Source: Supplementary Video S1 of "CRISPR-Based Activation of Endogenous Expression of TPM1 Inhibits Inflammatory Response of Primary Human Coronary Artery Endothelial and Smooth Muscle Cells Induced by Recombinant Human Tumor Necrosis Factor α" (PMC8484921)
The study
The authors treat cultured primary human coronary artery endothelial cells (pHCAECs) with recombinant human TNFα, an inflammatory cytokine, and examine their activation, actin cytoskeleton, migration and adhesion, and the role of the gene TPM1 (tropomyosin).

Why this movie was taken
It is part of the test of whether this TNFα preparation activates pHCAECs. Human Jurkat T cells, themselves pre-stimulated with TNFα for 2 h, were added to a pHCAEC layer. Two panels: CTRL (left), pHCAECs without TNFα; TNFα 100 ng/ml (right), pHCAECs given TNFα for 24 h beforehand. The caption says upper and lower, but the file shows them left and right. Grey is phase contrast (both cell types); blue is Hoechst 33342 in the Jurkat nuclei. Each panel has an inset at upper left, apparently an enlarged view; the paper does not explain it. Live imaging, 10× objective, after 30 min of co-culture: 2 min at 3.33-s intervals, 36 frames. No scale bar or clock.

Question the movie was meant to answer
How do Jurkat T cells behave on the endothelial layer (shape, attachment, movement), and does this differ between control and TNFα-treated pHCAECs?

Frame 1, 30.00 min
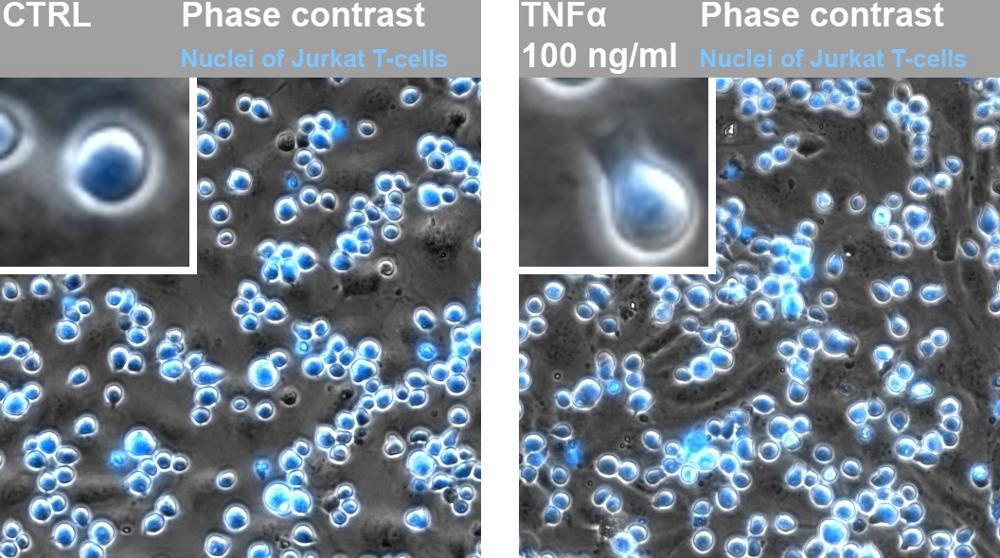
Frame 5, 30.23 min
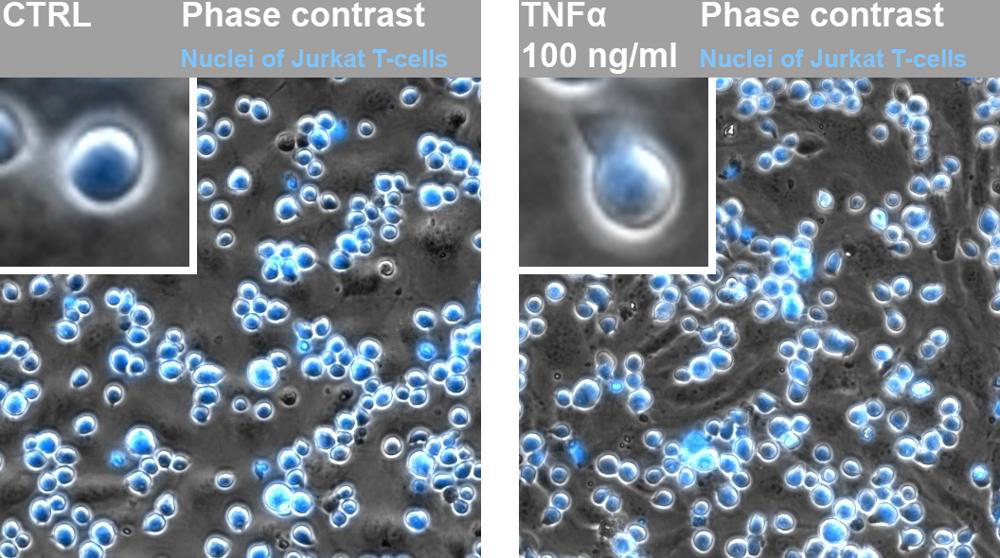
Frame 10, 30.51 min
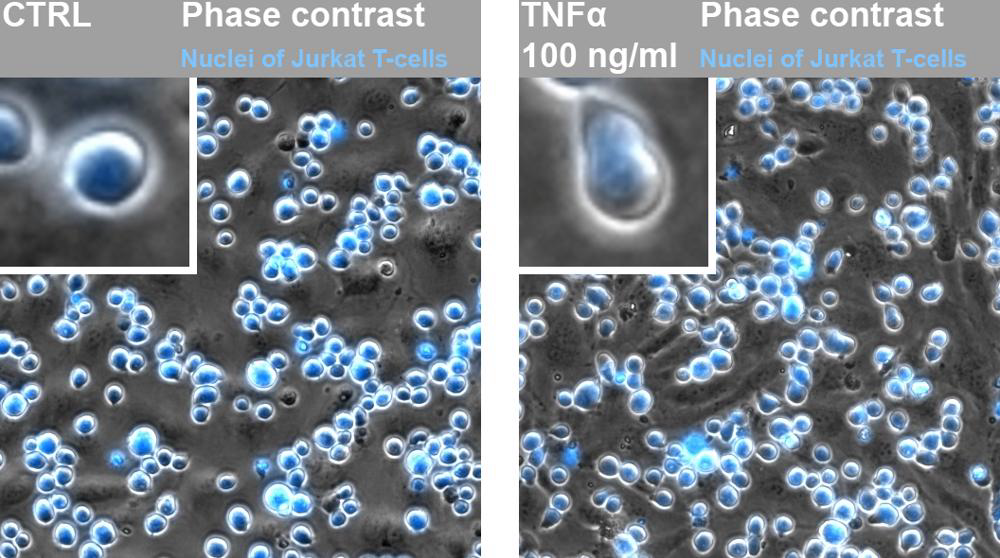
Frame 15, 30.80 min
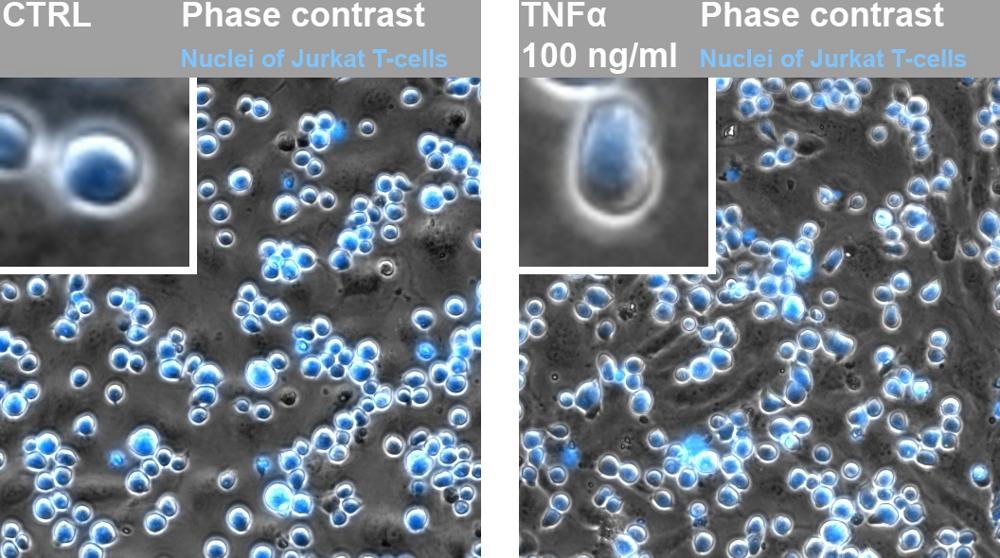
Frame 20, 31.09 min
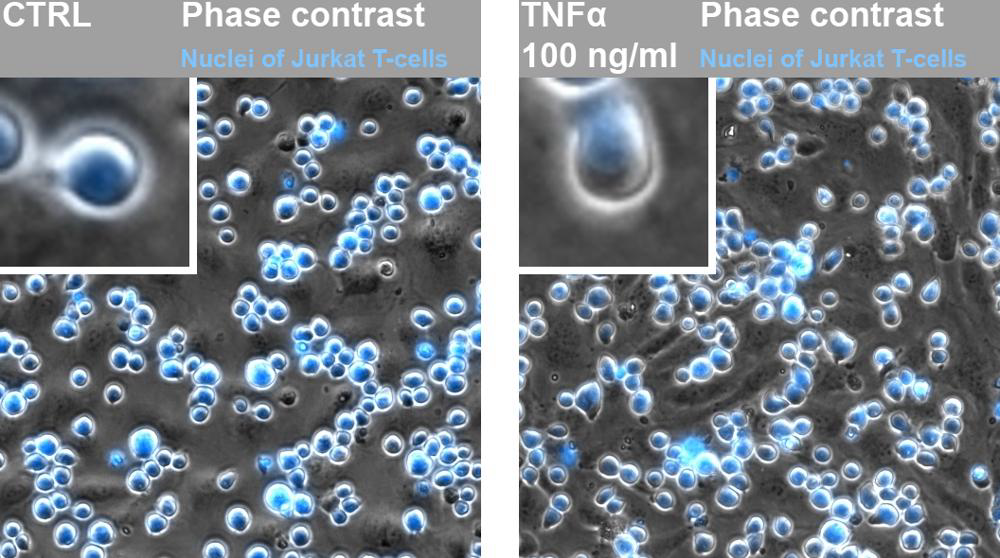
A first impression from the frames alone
Activated endothelium may lengthen the persistence of T-cell movement without enlarging each step. The notes' tracking gives 15 of 124 T cells displaced by more than half a cell diameter on TNFα-treated endothelium and 3 of 137 on control. Steps over 17 s are equally small on both layers, and pointed cells are about equally frequent. All Jurkat cells were pre-stimulated, so both populations may already probe with protrusions. The endothelium might then supply the traction or stable front that turns probing into net travel. That differs from simply switching motility on. VCAM-1 and ICAM-1 engagement is known to support T-cell crawling, but the link here is inference. There is one field per condition, and crowded cells may push one another.

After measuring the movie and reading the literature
On TNFα-treated endothelium, some T cells move straighter
In one two-minute film per condition, 38 of 145 T cells on TNFα-treated vessel-lining cells crept steadily in one direction (about 7 expected by chance) against 6 of 148 on untreated cells, although short steps had the same typical size on both.

The tests that would settle the cause cannot be run here: there is one selected field per condition, no film with integrin blockade, no unstimulated T cells and no passive reference. My first model, a distinct crawling subset with constant drift, also failed in detail.

The observation stands. T cells normally stick to inflamed endothelium and then crawl. I re-tracked 148 control and 145 TNFα nuclei. Median 17-s steps are equal (0.99 and 0.98 px), yet 1 control and 16 TNFα cells move more than half a diameter. Thirty-eight of 145 TNFα cells travel straighter than their own randomised steps allow, against 6 of 148 in control, where about 7 are expected by chance. The difference survives drift corrections, removal of smooth field motion, isolation of cells and a separate phase tracker, and headings are not shared. Removing two likely debris tracks changes little.

The interpretation is only partly right. The random part of the motion is the same on both layers, about 0.02 µm²/s, and a directed part of about 2 µm/min appears only on TNFα. At 17 s this creep is smaller than the jiggle, so medians hide it, while the upper tail and mean squared step do increase. Longer-stepping cells turn less. A uniform one-step lengthening of persistence predicts too few directed cells and too fast a loss of heading. Conversely, constant drift holds direction too long, a sharp subset leaves the slowest cells too random, and speed rank between halves is hardly conserved (rho 0.14). What remains is an intermediate picture: creep of graded speed whose heading lasts tens of seconds. I did not fit that model.

Cause is open. VCAM-1 and E-selectin rise on this endothelium, but soluble TNFα probably also differed during co-culture. The control jiggle could be largely thermal motion of loosely resting cells; the size is right under assumed viscosity and wall effects, but control cells also change shape and their steps are briefly correlated.

The source already reports faster T cells on TNFα endothelium (0.16 vs 0.41 µm/min), and its directness plots in Fig. S3 concern endothelial cells. The nearest opened paper links probing versus crawling to integrins; speed–straightness coupling is also known. What is new is the split into equal jiggle and added creep, in this field pair: a new case of a known kind. Replicate wells filmed for 10–20 min, fixed Jurkat cells as a passive reference, TNFα washed out before co-culture, and VLA-4/VCAM-1 or ICAM-1 blockade would decide it.

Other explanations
1. Persistence lengthened with steps unchanged (first reader). For: equal medians; the slowest TNFα quintile still has cosine 0.20 vs 0.07 in control, better than a 30% subset model gives. Against: a uniform one-step version fails four checks, and movers step further. About 20%; a version with longer memory over a jiggle is not excluded.
2. Stage jitter, field or endothelial movement. For: TNFα registration is jumpier. Against: no common direction, affine R² about 0, both trackers agree. Under 5%.
3. Clumped cells pushing. For: several large movers end touching neighbours. Against: isolated cells show it; neighbour correlation is weaker on TNFα (0.12–0.13) than control (0.30–0.39). About 5%.
4. Firmer adhesion damping jiggle on TNFα while creep refills the step. For: isolated cells at >22 px, 10-s MSD 0.68 vs 1.48 px² (p=0.011). Against: at >26 px, 1.02 vs 1.11 (p=0.43). Possible addition, about 30%.
5. Soluble TNFα acting on T cells: co-culture was in the presence or absence of TNFα. Not excluded; about 20%.
6. Field choice: one field per arm, so cell-level p values overstate certainty. The paper's replicated velocity plot points the same way.

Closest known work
Nearest: PMC10204262 (opened in passages): T cells on cytokine-stimulated brain endothelium classed as probing, crawling or stationary; beta2-integrin blockade raises the probing fraction. Same idea of probing versus crawling set by integrin ligands; differs in primary Th1 cells, flow, no MSD or turning analysis seen.
PMC8484921 (source, opened): same experiment, faster T cells on TNFα endothelium; no split into jiggle and creep.
PMC6527389 (opened in passages): crawling on TNFα-stimulated HUVEC under flow, LFA-1/ICAM-1 dependent, later random; no resting-endothelium motility comparison seen.
PMC7237209 (opened in passages): T-cell speed and persistence coupled in vivo; the same coupling is seen here, in another setting.
PMC5810271 (opened in passages): TNFα, endothelial focal adhesions and subendothelial crawling; a different measurement.
PMC5943560 (review, opened in passages): crawling after adhesion, LFA-1/ICAM-1.
PMC8343233 (opened in passages): Jurkat E6.1 have low LFA-1; a VLA-4/VCAM-1 route is only inference.
Not opened: PMC2803105 (unavailable); Jaczewska 2014 (known through the source).
Left as new: for Jurkat cells on coronary endothelium, equal short-time motion with directional memory only on the TNFα field.

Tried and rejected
Drift (two corrections, affine), clumping, neighbour co-movement, tracker dependence, one-quadrant effect and debris did not remove the difference. Local-median subtraction left 0.00 vs 0.18. Removing the top 10–40% of net movers lowers TNFα cosine to 0.16, 0.14 and 0.08 (control 0.01, -0.01, -0.04), a biased selection.
My own first version, a distinct crawling subset with constant drift, was rejected in detail by simulation. Direction carries over between the two halves in TNFα (vector correlation 0.28), but speed rank hardly does (rho 0.14, p=0.088), also against a stable fast subset. Smaller jiggle of isolated TNFα cells depends on the threshold and is not claimed.

